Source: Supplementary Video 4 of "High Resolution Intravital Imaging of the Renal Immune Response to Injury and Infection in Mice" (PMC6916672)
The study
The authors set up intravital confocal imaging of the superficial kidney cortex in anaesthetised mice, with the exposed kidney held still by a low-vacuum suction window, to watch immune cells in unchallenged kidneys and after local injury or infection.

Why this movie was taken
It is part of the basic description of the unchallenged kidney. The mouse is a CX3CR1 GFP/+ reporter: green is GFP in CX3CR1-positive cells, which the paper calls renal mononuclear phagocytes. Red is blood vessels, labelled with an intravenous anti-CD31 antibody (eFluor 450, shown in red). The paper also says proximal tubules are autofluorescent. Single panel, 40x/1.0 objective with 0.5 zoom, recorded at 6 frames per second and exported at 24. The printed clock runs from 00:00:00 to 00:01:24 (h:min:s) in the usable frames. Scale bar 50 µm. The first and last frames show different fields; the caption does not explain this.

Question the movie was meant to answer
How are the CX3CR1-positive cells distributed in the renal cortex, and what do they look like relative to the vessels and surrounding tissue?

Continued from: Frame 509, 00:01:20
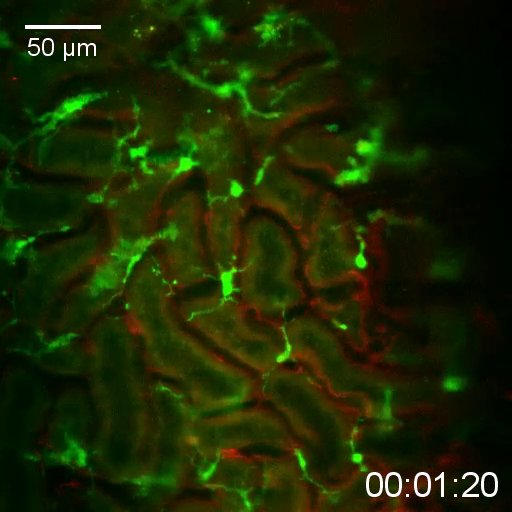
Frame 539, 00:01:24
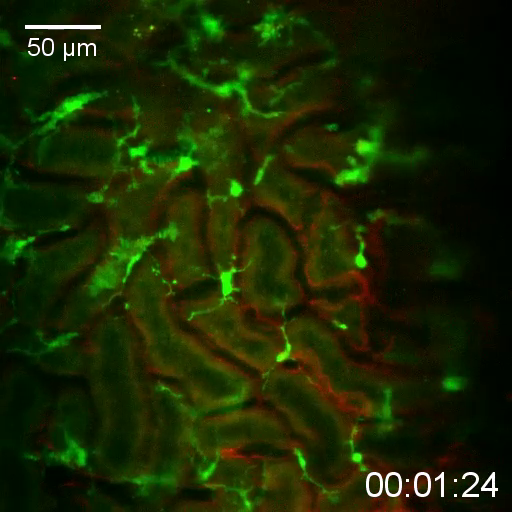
The resident phagocytes end the movie as they began, anchored and fully branched. The short cell in the mesh has now held within about 1 µm for about 47 s, when patrolling would have carried it nearly 8 µm.

Brief excursions in depth continue at the same regular interval. The last, near 1:24, almost hides the slender phagocyte and replaces the feathery cell with its tubule outline; both then return. It also shows the thin GFP-positive process near the bottom of the mesh seen in excursions since 26 s, as a fixed branch of a resident at another level would do.

Anti-CD31 label briefly fills the capillary below the teardrop-shaped cell near 1:22, then its dark lumen returns, again fitting labelled material passing in the blood. No circulating GFP-positive cell is evident.

Overall, the unchallenged cortex holds a dispersed, layered network of phagocytes along capillaries and tubules, with only occasional travellers in the blood. Moving the view explains the different first and last fields.

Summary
The unchallenged cortex keeps a network of anchored CX3CR1-positive phagocytes in the thin interstitium between tubules and peritubular capillaries, where resident cells could sample both. Their bodies and branches keep their places throughout. From about 14 to 24 s the view is moved to overlapping, neighbouring cortex: cells, capillaries and tubules shift together, so this is not migration. About every 1.75 s, throughout the movie, branches vanish and return within a fraction of a second, as expected if slow breathing carries the kidney through the focal plane. A lasting depth change near 30 s reveals longer processes and a feathery cell over a tubule.

Only a few cells move relative to the tissue. Two, probably monocytes, take the same capillary route, one between 19 and 22 s and one at 1:10 to 1:11; both start at about 200 to 300 µm per second and slow in the same mesh. Others are glimpsed for single frames near 25, 50 and 59 s and at 1:06. Capillary lumens fill and empty of anti-CD31 label while phagocytes stay in focus, so the blood probably carries varying label; the jump near 55 s is an acquisition change and the slow fading is probably bleaching. None of this shows vessel remodelling.

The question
CX3CR1-positive cells form a dispersed, mostly non-clustered network along capillaries and in the corners between tubules. Their shapes vary: compact bodies with fine branches, slender perivascular cells, large arbors, a ruffled cell and a sheet-like cell over a tubule. The frames at 0, 17, 23 and 37 s show this best, and 1:24 shows that the arrangement lasts.

The movie answers clearly for the general arrangement and appearance, but only partly for exact position. Without a calibrated depth series or markers for the capsule and tubule segments, it cannot establish layers or always separate perivascular from intravascular cells. GFP alone cannot distinguish macrophages, dendritic cells and monocytes.

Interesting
1. Two travellers, almost 50 s apart, pass the oval tubule, slow in the mesh below the teardrop-shaped cell (to about 13 and 60 µm per second) and leave the plane at nearly the same spot. Vessel geometry or slow branch flow might delay monocytes there, with or without brief adhesion. Confidence is high for the slowing, moderate for a repeatable site, low for adhesion. Faster imaging with labelled plasma and red cells, then integrin or selectin blockade, would test this.

2. Some phagocytes seem to combine a vessel-side body with sheets over tubules (star-shaped cells at 37 s, feathery cell from 30 s). One cell might thereby sample both blood vessels and epithelium. Confidence is moderate, since overlapping cells could mimic this. Calibrated z-stacks with sparse labelling and electron microscopy would test it.

3. Specks in the ruffled cell and between the large arbors give signal in both channels (17 and 23 s). They may be autofluorescent lysosomes or captured antibody; confidence in either is low. Mice without antibody or with labelled isotype control, plus spectral imaging and a lysosome marker, would separate these.

